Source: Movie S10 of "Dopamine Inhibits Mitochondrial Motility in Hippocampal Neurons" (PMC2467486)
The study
The authors culture rat hippocampal neurons from E18 embryos, label their mitochondria with a fluorescent protein delivered by a lentivirus, and film axon segments before and after adding drugs that act on dopamine receptors, to test how these receptors affect mitochondrial behaviour.

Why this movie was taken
It is the after-treatment half of a before/after pair (Movie S9 is before) for SKF38393, a dopamine D1 receptor agonist, used at 33 µM. Green is MitoEYFP, which marks mitochondria in infected cells. It is a single-panel widefield fluorescence time-lapse, 63x objective, 17–21 days in culture. Frames were normally taken every 30 s. The caption says two hours after the drug, but the printed clock (h:min:s) runs from 00:00:00 to 02:29:01. Two blue lines are drawn along one process; the paper does not explain them, but they probably mark the axon segment analysed. No scale bar, and the direction of the cell body is not marked.

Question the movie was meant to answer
How do the mitochondria in the axon behave over time in the presence of a D1 receptor agonist?

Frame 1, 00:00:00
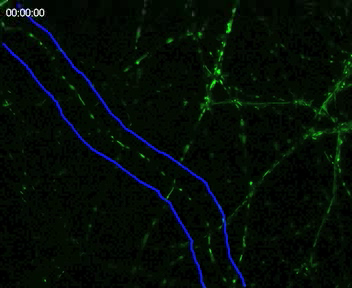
These are mature hippocampal neurons whose axons depend on mitochondria spread far from the cell body, where they supply ATP and buffer calcium for boutons and excitable membrane. MitoEYFP shows only the mitochondria of infected cells, so the axon itself, its uninfected neighbours and its microtubule tracks are unseen. In other work on cultured neurons, kinesin-1, linked through TRAK and Miro, carries mitochondria outward and dynein carries them back, while most organelles sit docked at any moment, some held by syntaphilin. SKF38393 activates D1 receptors, which classically raise cAMP and PKA activity; the movie asks whether such signalling changes how often mitochondria move, stop or reverse.

Here the agonist is already present. Between the lines, mitochondria lie mostly in single file as separate short rods and dots with long empty gaps, the usual arrangement in a thin axon and no sign of a continuous network or gross swelling. One oblique rod midway probably belongs to a crossing neurite. The thicker, branching processes nearby hold crowded, partly elongated mitochondria, so they are probably dendrites or neurite bundles. A single frame cannot separate docked from travelling organelles, and with the cell body unmarked, any later movement cannot be called anterograde or retrograde.

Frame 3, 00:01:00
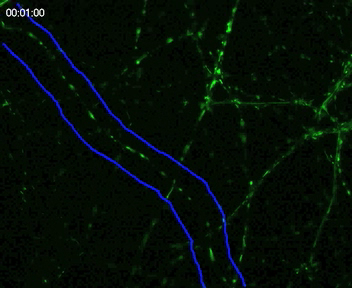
The axon is still transporting mitochondria with the D1 agonist present: over this minute a few organelles move along it while most stay docked. A slim rod in the upper half of the segment barely shifts in the first 23 s. By one minute it has left its site, and the resident mitochondrion just ahead is longer and brighter, so the rod most likely ran up to it. Midway, another short rod advances steadily toward its neighbour, and near the lower end two separate rods become one compact body. All three shifts go the same way along the axon, which suggests one motor type is driving them, though which one is unknown.

Halting beside a docked mitochondrion could mean capture at a shared anchoring site, such as a bouton, or a pause before passing. Widefield images cannot distinguish fusion from overlap, and a slight focus change may add to the brightening. Neighbours that hold position show that the axon itself did not slide.

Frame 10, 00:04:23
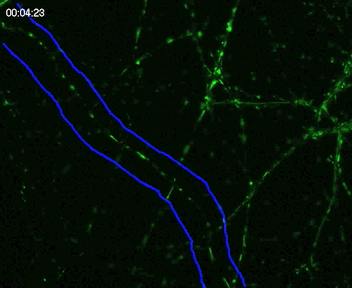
The axon's moving mitochondria are travelling in a stop-and-go way past docked ones. The slim rod that reached the upper resident mitochondrion stretches out beyond it, pulls away, and by 03:00 lies beside the next small mitochondrion, where it almost halts, inching on only by 04:23; the resident remains as a dot. Near the lower end, a slender rod likewise emerges from the compact body and sits farther along by 03:00. Those two earlier meetings were therefore brief overlaps rather than lasting fusion, though transient fusion cannot be excluded.

Midway, the advancing rod joins its neighbour into one long profile, which then shortens toward the neighbour's position. Its outcome is unresolved.

All the movement keeps the same direction, with no visible reversal, consistent with the same motor type driving these organelles. Pauses beside residents probably reflect local docking sites, narrow passage or brief motor disengagement. Whether the agonist influences this cannot be judged without the pre-drug movie.

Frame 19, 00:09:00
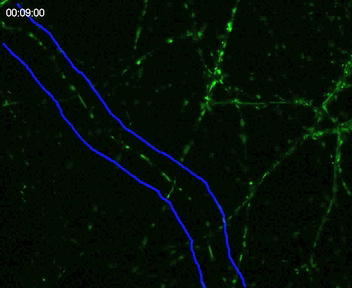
The axon keeps sending mitochondria the same way, but at very uneven speeds. The midway encounter left unresolved earlier now ends in separation: by 05:00 the joined profile stretches onward, and by 06:00 a rod lies clear of the resident, then creeps to the crossing neurite by 09:00. Which organelle left, and whether they exchanged any contents, cannot be told. The slim rod behind follows a similar course, slipping off one small resident, pausing at the next from 06:00, and by 09:00 apparently reaching the resident the first rod left.

A new slender mitochondrion enters at the upper end from 06:00 and has passed the first resident by 08:00; one minute later it has passed several more. In that single minute it goes about one and a half times as far as the slim rod went in the whole interval. It probably has engaged motors and a clear track, whereas the slow ones may be stalled by tethering or repeated detachment. The slender rod at the lower end has gone, probably beyond the segment. Most residents stay docked, and no reversal is visible.

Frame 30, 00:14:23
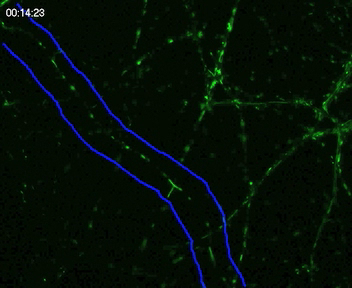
The axon lets its fast mitochondrion overtake the whole row of docked ones, until it meets the midway rod still waiting before the crossing neurite. The slender organelle slips past the next residents by 10:00, overlaps the pair beyond at 11:00 and stretches clear by 12:00. By 12:23 its outline joins that of the waiting rod. The pair then only creeps forward, spanning the crossing at 14:23, where their combined MitoEYFP signal is about one and a half times that of the waiting rod and resident alone. The Y shape is therefore probably overlap of several mitochondria in two neurites, not a branched organelle. The residents it passed earlier stay where they were, so it did not sweep them along.

A dimmer profile spans the crossing at 10:00 and lies well beyond it by 11:00. It follows on in even steps from the slim rod, so that rod most likely passed both its last resident and the waiting organelle. The crossing therefore holds some mitochondria but not all, as a docking site or a tight passage might.

Near the upper end another rod creeps until about 13:23, then pulls away from a small resident by 14:23. Travel remains one-way, with no visible reversal.

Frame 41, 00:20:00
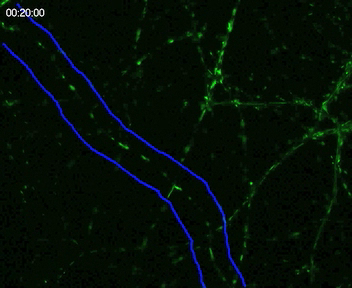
The axon now shows two outcomes at the crossing: one mitochondrion is released and one stays. The slender mitochondrion stretches out beyond the crossing by 16:23 and is clear of it by 18:00, when a similar slender rod appears well down the segment, just short of the resident near the lower end. The steps between are continuous, so it is most likely the same organelle, which sped up sharply on release as if motors re-engaged after a tether or obstacle gave way. It reaches the segment's end by about 19:23. A bright short body remains just past the crossing rod, far stronger than the small resident there before. The signal left behind matches that of the midway rod before the meeting, so that rod has probably been captured.

The rod that left the upper end becomes a second fast traveller. It overlaps one resident at 15:23, runs free by 16:23, passes the next around 17:00, then slows after 18:00 and merges in outline with another resident by 20:00. Capture, fusion and simple overlap remain possible there. From 18:23 a small compact mitochondrion enters behind it and runs quickly past the upper residents. Residents still hold their sites, so passing cargo does not dislodge them, and all resolvable travel keeps the same direction.

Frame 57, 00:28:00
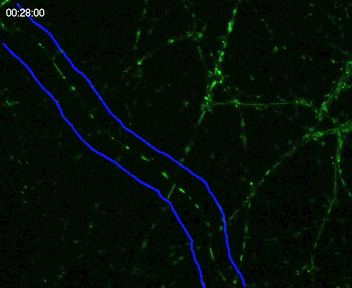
The axon now carries mitochondria at clearly different speeds on the same stretch, and fast ones overtake slow ones. Two small, compact mitochondria run the axon one after the other. The first has already passed the upper residents at 20:00, passes the crossing around 23:00 and reaches the segment's lower end by 25:23. The second enters at about 20:23, lies among the upper residents at 22:23–24:00, and is beyond the crossing by 28:00.

Meanwhile the second fast traveller's stop proves to be another temporary hold, not lasting capture. Its joint outline with the resident persists until about 22:23, then stretches forward by 24:00. By 25:23 the resident is left as a dot while the traveller overlaps the next docked mitochondrion. The second compact mitochondrion, which entered far behind it, overtakes it there at about 26:00, so their profiles form a chain at 26:23. At 28:00 the slower, brighter traveller is only nearing the crossing. Repeated release after minutes of holding fits reversible tethering or motor re-engagement, and overtaking shows that a slow organelle does not block the track.

A further long, slender mitochondrion enters near the upper end by 25:23 and moves down the row by 28:00. Supply thus continues one way past residents that largely keep their sites, with no visible reversal.

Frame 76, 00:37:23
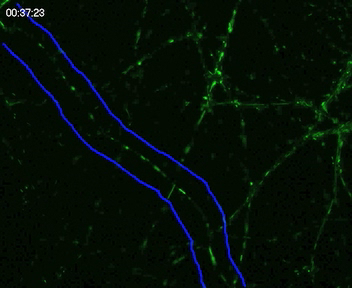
The axon has entered a phase of brisker traffic: mitochondria follow one another along the same track, still in one direction. The long, slender mitochondrion passes the upper residents by 29:23 and nears the middle group at 31:00. Meanwhile, the bright one waiting before the crossing leaves by 29:23, when the docked rod just beyond looks enlarged. A brighter, longer profile is at the next site by 31:00. At 33:00 one mitochondrion spans the crossing while another lies just short of the lower resident, which is compact and bright by 34:23. A second organelle reaches that approach at 36:00, so arrivals probably converge there, though whether they fuse, stop or pass beyond is unclear.

Another slender mitochondrion appears near the upper end at 34:23, runs past residents by 36:00 and has probably reached the stretch before the crossing by 37:23. Its steadier run suggests sustained motor engagement. Residents largely keep their sites, so individual tethering, rather than a general block, probably keeps most organelles still. No reversal is visible.

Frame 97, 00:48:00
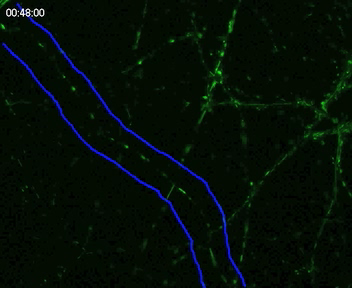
The axon's last clearly followed travellers leave the segment, after which docked residents dominate what can be seen. The slender mitochondrion before the crossing does not wait there: it passes the crossing by 38:23, lies on the approach to the lower resident at 39:00 and reaches the segment's end by about 40:23. It thus crosses the whole segment in about seven minutes, which fits sustained motor engagement. The bright body that had been held at the lower resident moves much more slowly. It draws out beyond the resident from 38:00, separates by about 42:00 and leaves the segment by 44:23. The convergence there was therefore passage after a hold, not lasting accumulation; a short rod is left at the resident's site.

By 48:00 the crossing rod, the body captured just past it and most residents keep their sites, so docking outlasts each burst of transport. Whether traffic truly lulls is uncertain: from about 40:23 the stored movie carries most of the axon over unchanged between full refreshes, the next being at 48:00, so faint travellers could be lost. General dimming could be focus or bleaching, so it does not show mitochondrial damage.

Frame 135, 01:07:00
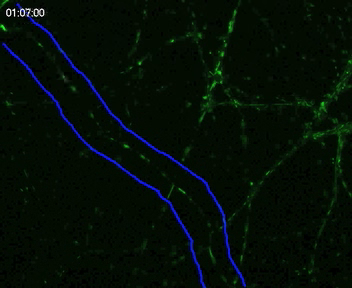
The axon keeps its docked majority in place, and a new mitochondrion sets out along it. Most residents in the upper and middle segment, the crossing rod, the bright mitochondrion just beyond it and the short rod near the lower end occupy the same sites at the full refreshes of the stored movie at 48:00 and 01:00:00. Docking that outlasts many passing organelles points to stable anchoring, with syntaphilin-type tethering to microtubules a likely but untested mechanism.

Transport has not stopped. A faint organelle enters at the upper end at 01:01:00, reaches the first upper resident by 01:03:00, comes up behind the next at 01:04:23–01:05:00 and lies just past it by 01:07:00. These steps run in the same direction as the earlier traffic, at a pace slower than the fast runs. Between refreshes most of the axon is carried over unchanged, so other faint travellers could be missing and the traffic rate cannot be judged. The residents remain short and separate, with no clear sign of fragmentation, swelling or lasting fusion.

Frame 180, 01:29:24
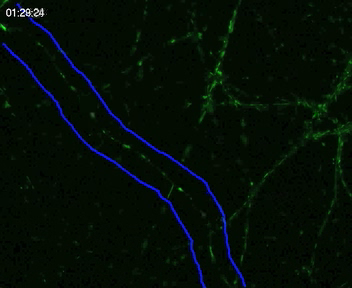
The axon is transporting again in this interval, still in the one direction, while most residents stay anchored. An organelle at the upper residents around 01:08:23 is followed by profiles at the middle group by 01:12:00, before the crossing at 01:13:00, beyond it at 01:14:23 and past the lower rod at 01:16:00, leaving the segment by about 01:20:00. One traveller could account for all of these. A second moves from the middle group at 01:14:23 to the crossing by about 01:20:00, merges with the bright resident just beyond it, then appears farther along at 01:25:00 and parks between the crossing and the lower end by about 01:26:23, where none lay at 01:24:00. Other profiles advance among the upper residents.

The bright resident beyond the crossing is an elongated rod until 01:14:23, shorter by 01:18:00 and a compact spot by 01:26:00. With travellers meeting it in these minutes, a departing partner is plausible, but division, shape change or tilting would look similar, and its neighbours keep their form, so this is not general fragmentation.

Many sites have now stayed occupied for more than 80 minutes. Most of the axon is still carried over unchanged between refreshes, so this traffic is a minimum. In the crowded neurites the overall arrangement persists, with no wholesale redistribution or collapse.

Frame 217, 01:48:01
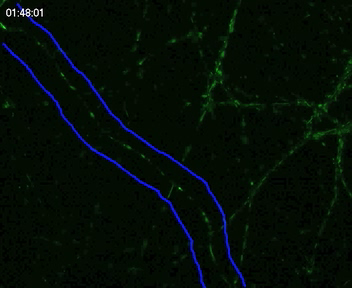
The axon still holds most of its mitochondria at fixed sites, while one more appears to work its way slowly past the crossing. The upper and middle residents, the crossing rod and the rod near the lower end keep their places, which extends the evidence for long-lasting anchoring under the agonist.

The mitochondrion that recently parked between the crossing and the lower end holds its site. A spot thickens the stretch before the crossing at 01:34:00, signal appears at the crossing at 01:36:00–01:38:00 and beyond it by 01:40:01, and the parked mitochondrion then looks brighter and longer. By 01:46:01 a bright body lies just past it, leaving a smaller one at its site. The simplest reading is that a second organelle arrived and overlapped the parked one before shifting on, in the same direction as earlier traffic, though which of the two moved cannot be told. Better focus alone would not displace the signal along the axon.

The resident just beyond the crossing stays compact. Because much of the axon is carried over unchanged between refreshes at 01:36 and 01:48, faster transits may be missing. The crowded neurites keep their arrangement, with no general fragmentation or collapse.

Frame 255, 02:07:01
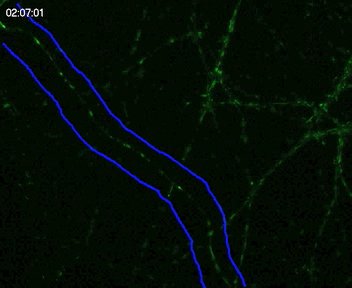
The axon's transport is again easy to follow, at both ends of the segment. The bright body just past the parked mitochondrion holds its site at 01:51:01, stretches onward by 01:54:24, reaches the spot before the lower rod by about 01:55:24 and leaves it by 01:58:01. It overlaps the lower rod around 02:00 and lies beyond it by about 02:05, where it slows. It therefore passed on rather than stopping at the spot, at a creeping pace compared with the early runs. The mitochondrion that parked before it, in place since about 01:26, stays behind, then itself inches toward the spot from about 02:02. So docking lasting more than half an hour can be reversible, probably through tether release or motor re-engagement.

Near the upper end, two mitochondria arrive in succession: one enters at about 01:51:24 and joins the resident there by 01:58:24, and another enters at 02:00 and joins by about 02:05. That site is then bright and elongated, so arrival and docking, not focus, explain it. A thin profile beyond it at 02:07:01 may be another traveller.

Most other residents keep their sites. The crossing rod now looks weaker and interrupted, but defocus or shape change is as likely as division.

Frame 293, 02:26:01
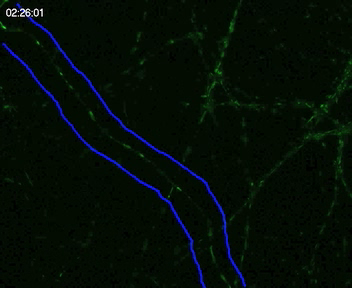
The axon keeps delivering mitochondria in the earlier direction, now at a modest pace. A mitochondrion held at the resident near the upper end is released at about 02:10:24 and moves down the row of upper residents, reaching them at 02:12–02:14 and the next bright resident by 02:16:24, where the joint outline becomes brighter and elongated. The resident it left stays behind as a short body. A dimmer profile then draws out beyond that bright resident at 02:18:01 and nears the middle group by about 02:19:24, with faint signal reaching the next of those residents by 02:25. Whether part of one organelle moved on or a different one left cannot be told, and a thin profile before the crossing at 02:26:01 cannot be tied to it.

At the lower end, the organelle that had slowed beyond the lower rod moves on from about 02:15:24 and is a separate body nearer the segment's end by 02:18:24. Part of that body extends past the end by about 02:24, while a compact body remains, so onward movement explains the shortened rod better than division.

The crossing rod looks continuous again, so its earlier interruption was probably defocus. Most residents and the crowded neurites keep their arrangement, so transport still involves a mobile minority.

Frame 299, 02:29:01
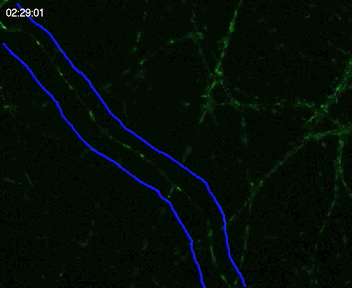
The axon ends the movie in its docked-dominated state, with no clear run by any mitochondrion over these last three minutes. That stillness is weak evidence, because the last full refresh of the stored picture was at 02:24 and most of the axon is carried over unchanged from it. The thin profile just before the crossing stays in place, and may be a held traveller or a faint resident. The separate body near the lower end also persists, so it has at least paused there or belongs to that site.

The crowded neurites keep their arrangement too, and the mitochondria remain discrete, without general swelling or collapse. Across the movie, one-way transport, repeated pauses, overtaking and long-lasting docking all occur with the D1 agonist present, so D1 activation does not abolish motility here. Whether it raises or lowers motility needs a quantified pre-drug comparison, and the direction relative to the cell body remains unknown.

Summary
Hippocampal axons place mitochondria far from the cell body, where they supply ATP and buffer calcium. In other work, kinesin-1 and dynein move these organelles along microtubules (PMC10011603) while anchors such as syntaphilin hold most of them still. MitoEYFP shows both states here with the D1 agonist present.

At 00:00:00 the axon holds short, separate mitochondria in single file. From 00:01:00 a mobile minority travels past the docked ones, all in one direction. In the first 41 minutes at least eight travel, at very different speeds. Some pause for minutes at residents or near the crossing neurite; others run the whole segment in about seven minutes (00:18:23–00:25:23, 00:33:23–00:40:23) and overtake slower ones. Most meetings end in separation, but one rod that reached the crossing is probably captured there (about 00:17). After about 00:41 the stored movie carries most of the axon over unchanged between refreshes 12 minutes apart, so traffic is under-recorded. Even so, one-way travellers appear from 01:01:00, at 01:13:00–01:26:23, slowly at 01:34–01:46, and again at 01:51–02:25. At 02:29:01 most residents still occupy their early sites. The mitochondria stay discrete, without general swelling or collapse.

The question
With the D1 agonist present, most axonal mitochondria stay docked, while a minority moves intermittently and in one resolvable direction. The clearest runs are at 00:06:00–00:12:23, 00:15:23–00:19:23, 00:18:23–00:30:23 and 00:28:00–00:40:23, with later ones at 01:13:00–01:20:00 and 02:10:24–02:16:24.

The movie answers the descriptive question partly. It shows that motility continues throughout, but the apparent lull after 00:41 cannot be told from loss in the stored file. The pre-drug Movie S9 shows the same axon with residents at matching sites and intermittent traffic that also goes mostly this way, with at least one short backward movement. The one-way bias therefore does not need the agonist. One axon, filmed with different contrast, cannot show whether the agonist raises or lowers motility: that needs vehicle controls and more axons. The unmarked cell body leaves anterograde and retrograde unresolved.

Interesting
First, travellers repeatedly slow at the crossing neurite (00:09:00, 00:12:23–00:14:23), yet others pass it without stopping (00:10:00, 00:23:00, 00:38:23). A bouton, narrow passage or altered microtubules could hold some cargo selectively. I am confident in the pauses, but not in their cause. Imaging synaptic markers and growing microtubule ends, then mapping pause sites, would test this.

Second, passing mitochondria leave residents in place, yet one that parked at about 01:26 starts to move on at about 02:02. Docking may therefore be strong but reversible. I am confident about the residents, moderately so about the release, because a second organelle overlapped it meanwhile. Photoactivating single mitochondria, with and without syntaphilin knockdown, would measure docking times; a matrix-targeted photoactivatable protein would also reveal brief fusion during encounters.

Third, mitochondria overtake one another on the same stretch (about 00:26:00) while travel stays one-way. Separate microtubule tracks, or differences in motor number or tethering, could explain the spread of speeds. I am confident in the overtaking, less so in why. Faster, uncompressed imaging with a marked cell body, in treated and untreated axons, would test it and show whether traffic is truly clustered in time.

